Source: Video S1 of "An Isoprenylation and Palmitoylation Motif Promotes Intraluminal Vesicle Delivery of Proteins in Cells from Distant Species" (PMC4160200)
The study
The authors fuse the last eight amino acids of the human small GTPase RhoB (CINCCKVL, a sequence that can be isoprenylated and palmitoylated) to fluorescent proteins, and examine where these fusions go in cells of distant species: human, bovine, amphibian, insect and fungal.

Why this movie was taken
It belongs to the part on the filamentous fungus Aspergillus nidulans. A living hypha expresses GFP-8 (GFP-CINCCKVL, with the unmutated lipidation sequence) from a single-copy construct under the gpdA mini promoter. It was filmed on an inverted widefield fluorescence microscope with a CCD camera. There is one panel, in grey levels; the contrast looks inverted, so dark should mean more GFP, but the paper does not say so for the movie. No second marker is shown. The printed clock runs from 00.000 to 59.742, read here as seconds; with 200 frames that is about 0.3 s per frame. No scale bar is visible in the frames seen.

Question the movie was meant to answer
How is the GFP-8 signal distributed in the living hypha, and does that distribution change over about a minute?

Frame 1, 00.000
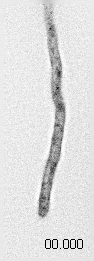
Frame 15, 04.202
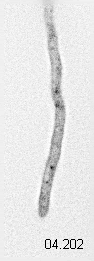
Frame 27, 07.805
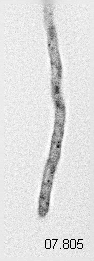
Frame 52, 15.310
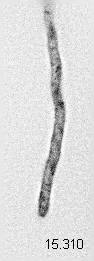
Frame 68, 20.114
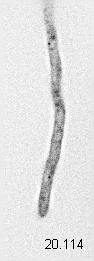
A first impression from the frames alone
GFP-8 foci run both ways along the hypha, pausing and reversing within seconds. Seen: compact foci shift tipward and backward over one to about six hyphal widths. Opposite runs occur in one stretch (frames 15-27 and 181-200), while the patch behind the apex and the distal structure keep their places. Bulk flow, stage drift and focus change do not explain this. Established: early endosomes in this fungus move this way on kinesin-3 and dynein. Inference: a human eight-residue lipidation tail is enough to place GFP on, or on cargo of, motile endosomes in a fungus. Neither the compartment nor the motors are labelled.

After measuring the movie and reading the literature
Tagged specks run both ways along fungal thread
In one filmed fungal thread, small fluorescent specks carrying a short human lipid-attachment tag travel in both directions, some stopping or turning back within seconds, and the source paper already reports and plots their two-way travel.

What makes the foci move was not tested: no marker, drug or motor mutant accompanies this movie, there is no second movie, and the cysteine mutant is shown only as a still. What follows concerns one hypha.

Compact GFP-8 foci run along it in both directions. A kymograph shows continuous diagonal tracks beside stationary bands. Drift is about one pixel, whereas runs span up to 76 pixels. A blind search for nine-frame runs found 26 segments, 14 tipward and 12 backward, above every shuffled movie, and none with inverted contrast. Thirteen are fast; the rest are slow shifts, and some repeat a track. Fast opposite runs coincide in only 7 of 91 active frames, chiefly frames 20-23. In frames 181-200 the two directions mostly follow one another.

Turning back is less secure than two-way travel. I traced nine foci from hand-chosen points and six turn, seven turns in all. Every one of 16 legs beats 99 shuffled movies, but against the same path moved elsewhere in the real kymograph, a harsher test, only eight do. Focus A passes on every leg: tipward to frame 13, backward to 27, tipward to 46. The other five turns could include particles crossing. An automatic linker found none, because it lost faint foci. One long pause was followed: focus B travels about seven widths backward and stops at the bend.

The best reading is endosomes on microtubules. Runs reach about 2.8 um/s, compatible with the paper's plotted speeds, although my scale comes from its kymograph. Long-range two-way motion is the accepted mark of early endosomes in this fungus, with kinesin-3 and dynein as known motors. The paper's marker, CMAC, labels vacuoles, and microtubule dependence is cited from earlier work. The palmitoylation mutant is cytosolic, so lipids matter for membrane placement. That the tail suffices to place GFP on moving endosomes is likely, not demonstrated.

It is not new. The abstract, Results and video legend state endosome movement, and Fig 7D plots speeds both ways. Fig 7C appears by eye to be this movie's kymograph, mirrored, with the same turns and stop. The nearest independent paper opened, PMC2884189, shows the same motion in the same fungus with native proteins. What remains is a count of turns that the published kymograph already displays. I score it as confirmed, ordinary for this organelle, and already in the source paper.

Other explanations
1. GFP-8 on cargo or another membrane hitch-hiking on early endosomes. Same tracks expected; Woronin bodies and peroxisomes do this (abstracts). Against: palmitoylation-dependent vacuole and plasma membrane labelling points to endocytic membrane. About 0.08.
2. Small motile late endosomes, vacuoles or secretory carriers. For: in human cells the tail prefers late compartments. Against: relatively static specks are taken as late endosomes in this fungus. About 0.1.
3. Drift, bulk streaming, focus change or noise. Against: about 1 px drift versus runs of 20-76 px, persistent stationary bands, opposite fast runs in 7 frames, 0 inverted detections. Under 0.01.
4. Some turns are two particles crossing or swapping. Not excluded for C, D, E, H and I (legs not all above the relocated null), especially I in frames 172-197. Unlikely for A. This would reduce the number of turns, not the two-way motion.

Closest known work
PMC4160200 (source, opened): same movie, observation and interpretation. Left over: only a count of turns and pauses, which are already visible in Fig 7C.
PMC2884189 (opened, passages; nearest independent paper): A. nidulans Vps32 and DidB fusions on bidirectionally motile early endosomes, with kymographs, a speed over 2 um/s and relatively static late endosomes. Same motion and same organism; differs in using native ESCRT proteins rather than a human lipid tail.
PMC4148197 (opened, passages): review of two-way early endosome motility by kinesin-3 and dynein, with direction switching. Same behaviour; not GFP-8.
PMC2780327 (opened, passages): RhoB tail targets GFP to the endo-lysosomal pathway in animal cells; the passages returned none on fungi.
PMC9882315 (abstract only): Woronin bodies hitch-hike on early endosomes.
Nothing is left as new in kind.

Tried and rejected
Nearest-neighbour linking: too strict, fragmented the faint tracks, no reversals found though V-shaped tracks are visible; its negative is reported but is not a fair test. Relocated-path null: went partly against me, only 8 of 16 legs at p of 0.05 or less; it is conservative because relocated paths land on other real tracks. Simultaneity over all segments (31 frames) was cut to 7 frames once slow segments were excluded. Direction-specific mean speeds not used as a result: slow segments sit at the search floor and some repeat a track. Intensity over time not interpreted because contrast is rescaled per frame.

